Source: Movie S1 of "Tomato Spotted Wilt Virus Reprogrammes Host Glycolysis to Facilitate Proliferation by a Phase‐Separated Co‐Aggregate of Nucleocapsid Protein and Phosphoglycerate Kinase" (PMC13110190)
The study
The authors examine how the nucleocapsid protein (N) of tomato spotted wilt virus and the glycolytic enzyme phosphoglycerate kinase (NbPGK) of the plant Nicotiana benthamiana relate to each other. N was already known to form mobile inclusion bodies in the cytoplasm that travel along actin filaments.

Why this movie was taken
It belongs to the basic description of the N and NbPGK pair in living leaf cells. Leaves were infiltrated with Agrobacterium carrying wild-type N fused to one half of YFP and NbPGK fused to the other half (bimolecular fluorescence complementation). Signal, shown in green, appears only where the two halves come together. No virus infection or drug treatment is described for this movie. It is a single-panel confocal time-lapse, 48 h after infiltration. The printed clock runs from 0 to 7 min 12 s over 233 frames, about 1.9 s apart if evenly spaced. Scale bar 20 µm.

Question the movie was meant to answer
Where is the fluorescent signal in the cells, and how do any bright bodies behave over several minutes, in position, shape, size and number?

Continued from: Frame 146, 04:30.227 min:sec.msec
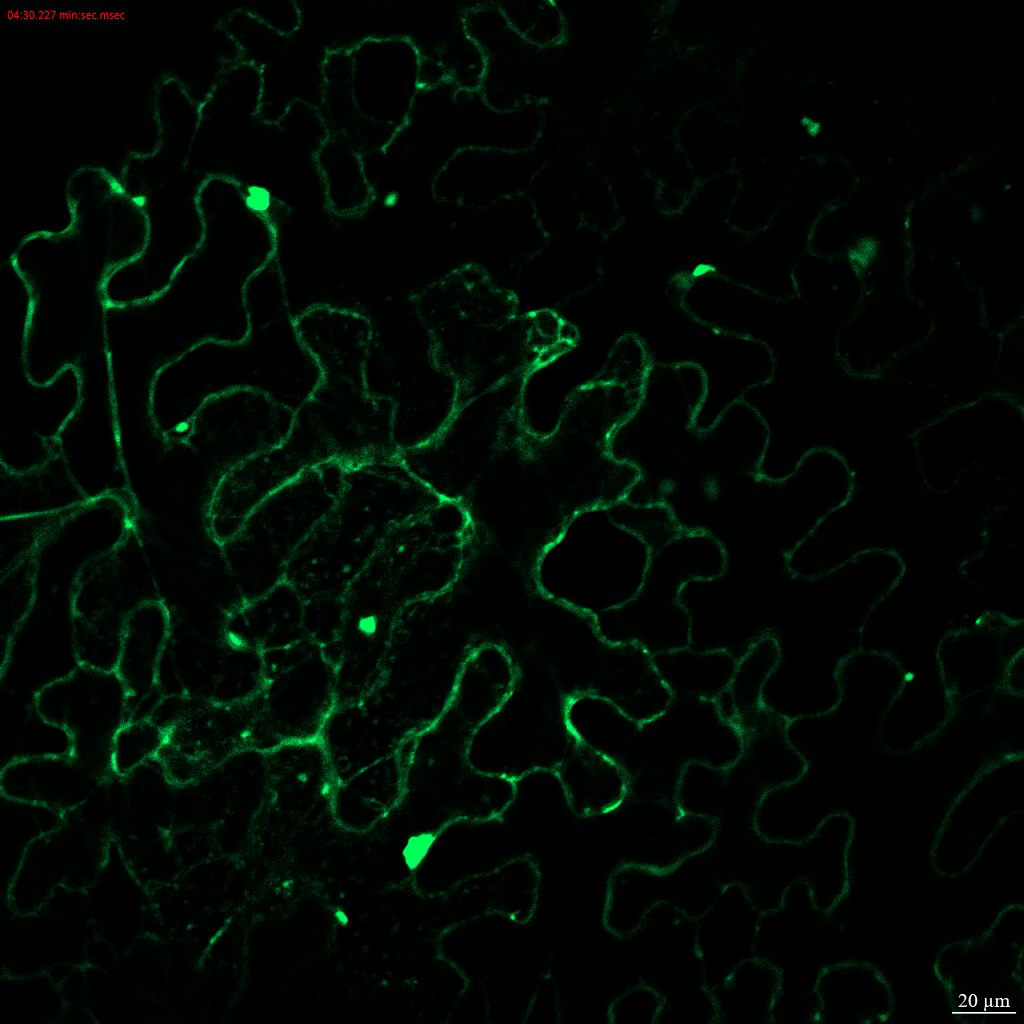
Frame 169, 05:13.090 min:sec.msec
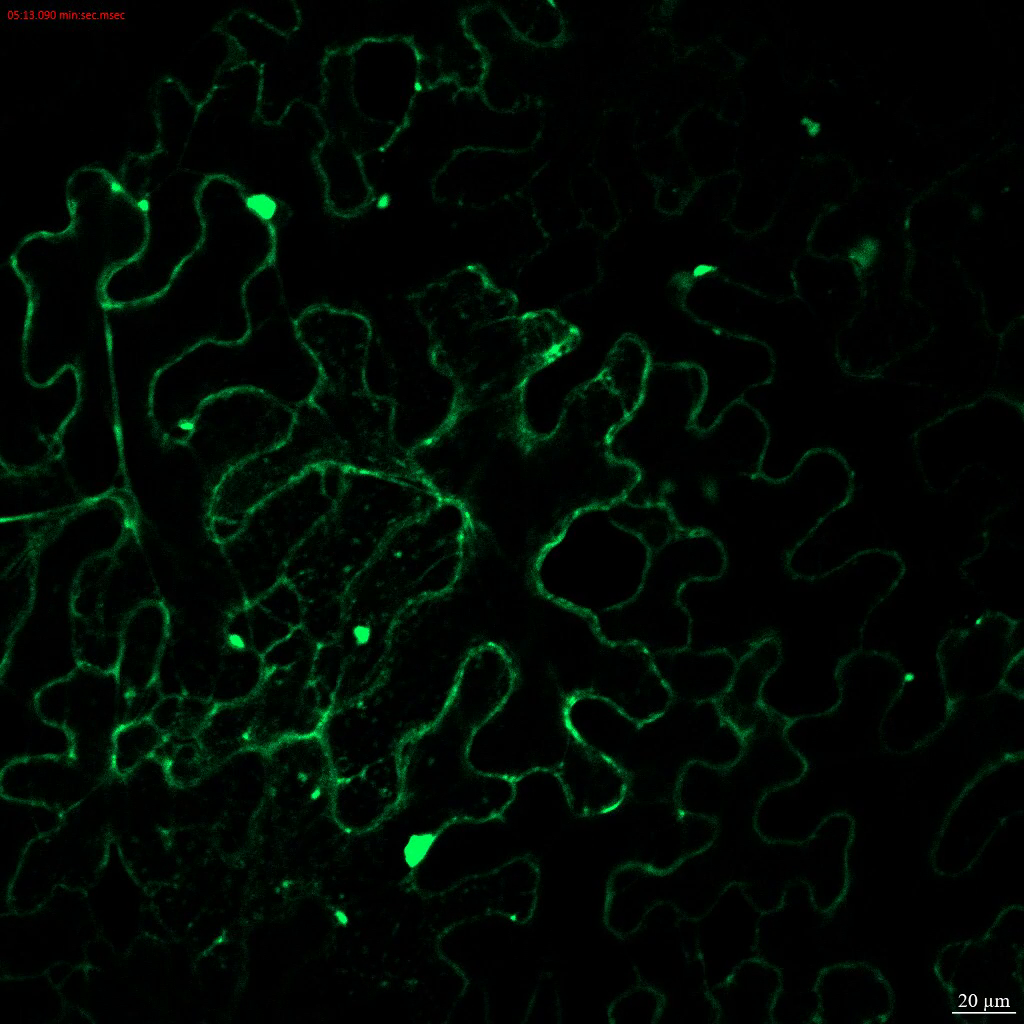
The merged body keeps its unity, which further favours fusion over a passing overlap. It stays in one piece for the whole interval of about 43 s while creeping roughly 3 µm along the peripheral cytoplasm. Its outline stretches again to about 9 µm, however, so it is not settling into a relaxed sphere. Cytoplasmic drag probably deforms a soft body here, although a stiff, irregular one turning in place would look similar, and saturation still hides whether the contents mixed.

The crescent of complex in the lobe near the central cell finishes tightening within about 10 s into a compact inclusion about 5 µm long, which then keeps its size and place. A stable new body is now in view, whether it condensed there or rose into focus. The small inclusion in the neighbouring lobe, round until now, flattens into a short bar pressed against the peripheral layer, a first sign that it is soft.

The central inclusion again waits about 20 s, moves 2 to 3 µm within roughly 8 s, then nearly stops, keeping its stop-and-go habit. The largest inclusion stays put, tapered against its peripheral layer.

Cytoplasm reorganises faster than the inclusions. In the adjacent lobe, the mesh collapses into a folded sheet with one dense patch, and the thin strand leading to it disappears. Complex pooled along the central cell's upper margin disperses, leaving thinner, parallel strands. No inclusion visibly divides, and no new pair fuses.

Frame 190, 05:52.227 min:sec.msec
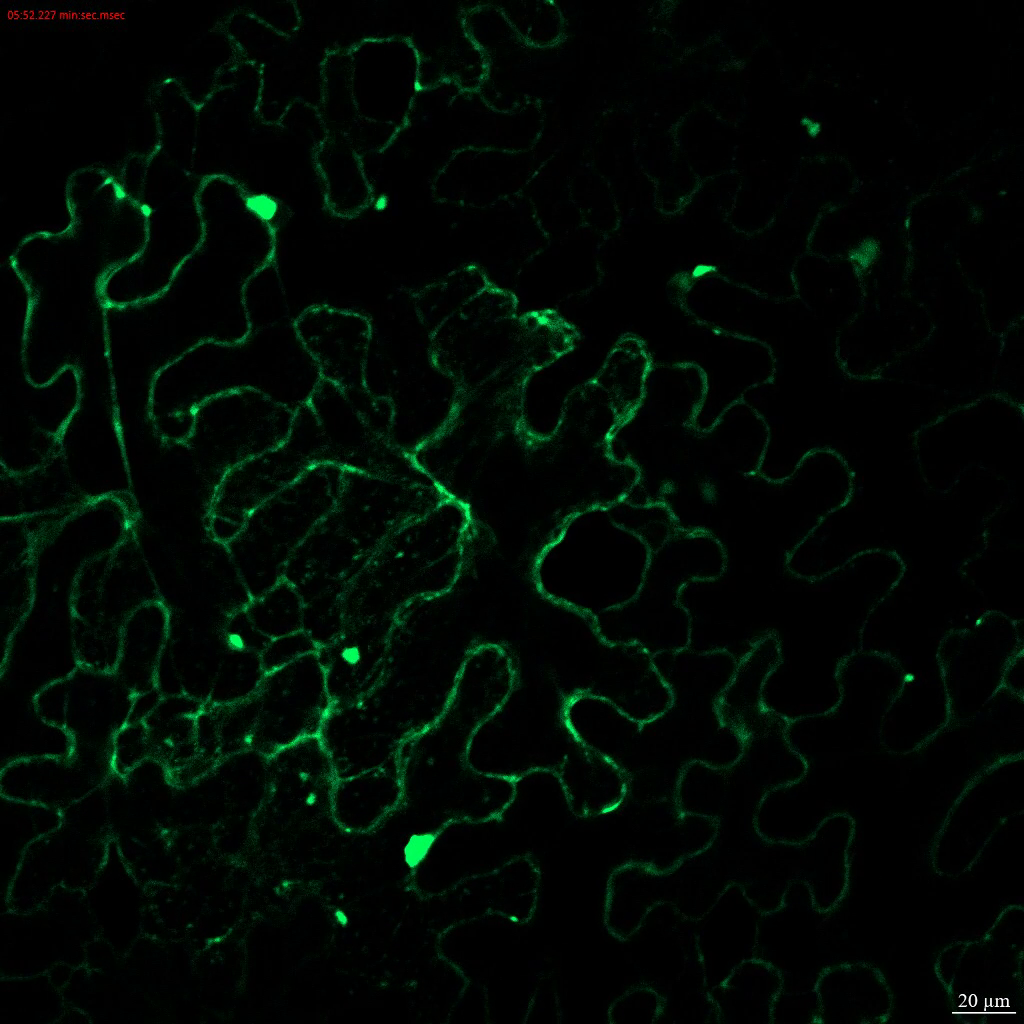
An inclusion now appears to divide. The small body in the lobe above the central cell, compact through most of the movie and lately flattened, is drawn out within about 15 s into a bar some 7 µm long, bridging from the peripheral layer into the lobe. By about 5:30 the bar thins in its middle and resolves into two unequal pieces about 5 µm apart. The larger stays on the peripheral layer and the smaller lies free of it and fades. Total signal there falls only about 15% as the bar parts, which fits splitting better than loss from focus. Pulling from both ends by cytoplasm or strands would explain it, though a bent body tilting through the optical section is not excluded.

The central inclusion makes its longest recent run. It creeps about 1.5 µm in the first 13 s, covers another 5 µm or so over the next 20 s at roughly 0.25 µm/s, then slows. It stays compact and heads toward the strand network beside it, so slow myosin pulling or cytoplasmic drag remain equally likely. The largest inclusion stays put and tapered.

The merged body remains in one piece nearly two minutes after contact, which again favours fusion. It also stays elongated rather than relaxing to a sphere, so it is probably viscous, gel-like or held by its surroundings. A cytoplasmic strand leading into the central junction brightens and thickens, probably as streaming brings in complex.

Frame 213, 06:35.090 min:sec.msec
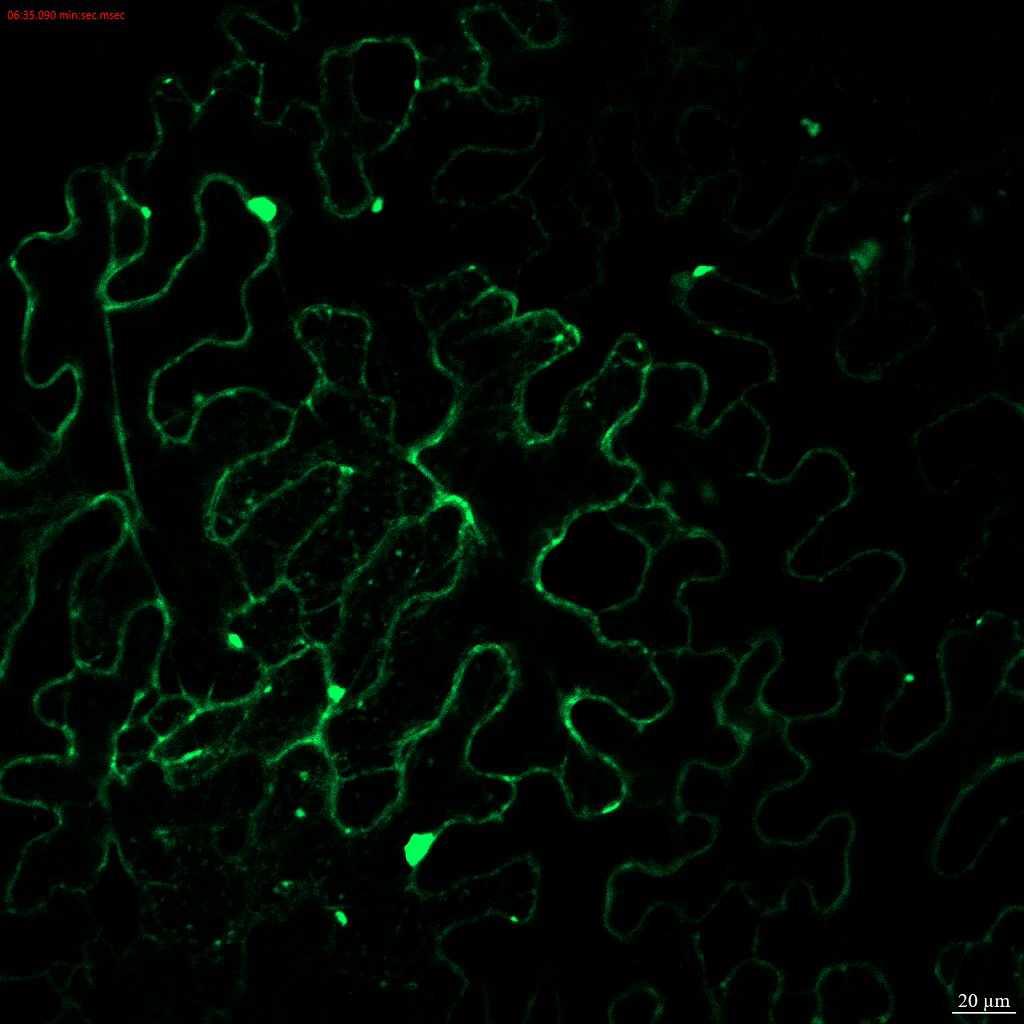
The central inclusion makes a clear run and stalls where strands meet the peripheral cytoplasm. It shifts only about 1 µm in the first 7 s, then accelerates, covering about 10 µm in 13 s and peaking near 1 µm/s, before slowing and holding for the last 15 s or so. It stays compact. That speed is several times its earlier creep and closer to the small body's earlier run, so its size does not limit it to slow motion. It also falls within the 0.6 to 1.5 µm/s reported for organelles and cytosol flow in this species [PMC4591342], so myosin-driven transport and capture by a faster cytoplasmic stream both fit; the strand junction may be where it docks or where flow slackens.

The two pieces of the divided small inclusion do not rejoin. The free piece fades from view, while the other slides about 3 µm along its peripheral layer and dims, by dispersing or by leaving focus.

The merged body and the largest inclusion barely move or change shape, so transport remains locally controlled.

Near the leftmost cells, a bright peripheral patch disperses while a thin strand appears beside it, so it was probably pooled complex. Complex also gathers along the curved layer at the central junction. In another lobe, one that strands link to the central inclusion, the cytoplasmic mesh opens into wider spaces, with a bright streak appearing late. No further inclusion visibly fuses or divides.

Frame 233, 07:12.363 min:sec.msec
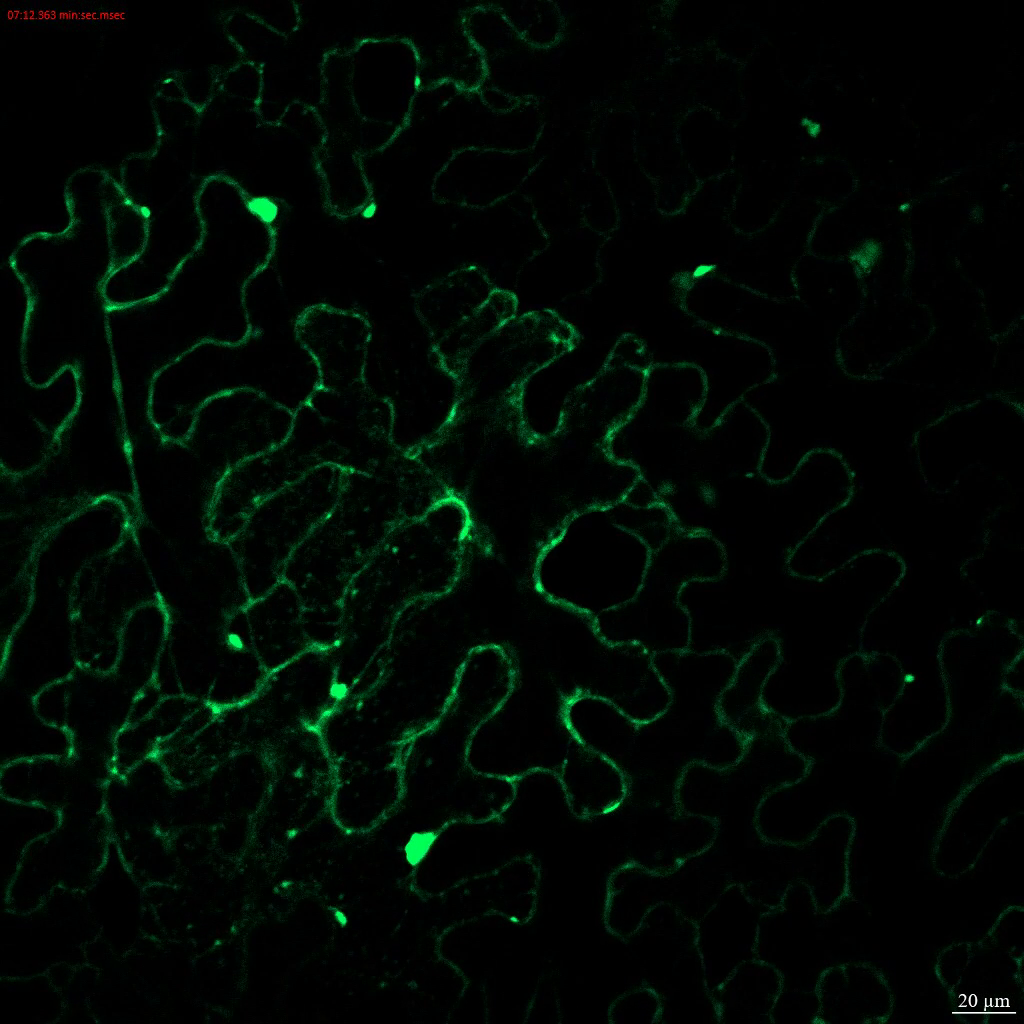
The streaming system redistributes complex while most inclusions stay parked. The central inclusion, which had just finished its fast run, remains within about 1 µm for the whole interval, so it has docked at the strand junction or reached slack flow. The largest body, the merged one and the newly compact one also hold. The merged body is still single about three minutes after contact, favouring fusion, though saturation leaves content mixing unproven. The isolated inclusion shifts about 3 µm at the tip of an upper lobe. The last piece of the divided small inclusion bulges from its peripheral layer, dims and is gone from view by about 7:00, so it dispersed or left focus.

The bright strand feeding the central junction thins within roughly 20 s, while complex stays concentrated along the curved layer it joins. Its cytoplasm has probably drained along or retracted. In the lobe linked to the central inclusion, the late bright streak breaks up and disperses, so it was probably pooled complex rather than an inclusion, while a strand linking that mesh toward the central inclusion thickens. Actin-dependent remodelling probably drives both changes. No inclusion visibly divides or newly fuses.

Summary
In these leaf epidermal cells, the YFP signal marks joined N–NbPGK. It lies in a diffuse pool within the thin cytoplasm around the vacuole and in compact inclusions from about 3 to 12 µm. Streaming kept reshaping the diffuse pool. Complex gathered into a wedge by 1:35 and reopened by 2:21. A packet entered a strand near 2:00 at about 1.3 µm/s, ran back some 10 µm after 2:20, and reached the far end by 2:50.

The inclusions mostly stayed parked between short, independent runs. The central one travelled about 40 µm overall, mostly in slow creeps with one run near 1 µm/s around 6:07, then stopped at a strand junction. The largest slid about 5 µm between 2:57 and 3:30 and held. Two bodies met near 4:02, rounded together by 4:30 and stayed one until 7:12. A small body stretched and parted into two near 5:30. Intermittent myosin pulling along actin, plus drag from streaming, would explain the movements, but neither filaments nor motors are labelled.

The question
The movie answers location and movement clearly, and shape and number partly. From 0:00 on, signal lies in peripheral cytoplasm, strands, fine puncta and bright bodies, although without a nuclear marker a nuclear position for the largest cannot be excluded. The bodies move independently, stop and go: compare the central inclusion at 0:00, 4:02, 5:13 and 7:12. Most keep their size, while the largest changes between angular, round and tapered (0:00, 2:21, 4:02) and loses about 40% of its area in the section, by turning, deforming or shifting in depth. One pair apparently merges (4:02 to 5:13), which is what the authors present this movie as showing. One small body apparently divides (5:13 to 5:52), and one new compact body appears by about 4:40. A single optical section still cannot give a true count. Binding specificity and actin dependence are not tested here.

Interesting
1. Two inclusions appear to coalesce (4:02 to 4:30), round up within about 20 s, then stretch and stay elongated. N–NbPGK bodies may be viscous or gel-like. In the paper's bleaching movie of the same pair, a bleached spot refills only gradually over about three minutes, which fits slow exchange, though the starting signal was saturated. In its N-YFP movie the bodies are only about 1 µm, so NbPGK, reconstituted YFP or expression level may change their size. I am fairly confident of fusion and unsure of the material state. Unsaturated z-stacks and two differently photoconverted bodies would test mixing.

2. Size does not set mobility: the central inclusion ran fast while smaller bodies stayed still, and it then stopped at a strand junction. Local tethering or slack flow could park bodies there. The pausing is clear, the cause uncertain. Tracking with labelled actin and ER, plus latrunculin or dominant-negative myosin XI, would separate these.

3. Bodies also form and break up. About 40 µm from the central inclusion, a diffuse crescent tightens over roughly two minutes into a stable compact body (by about 4:40), while the small body in the lobe above is pulled into a bar, splits and fades from view by about 7:00. Complex might condense from and return to the diffuse pool, with streaming tearing soft bodies apart. Confidence is moderate for the split and low for condensation, since focus could explain the latter. Fast volumetric imaging with integrated intensity would decide.

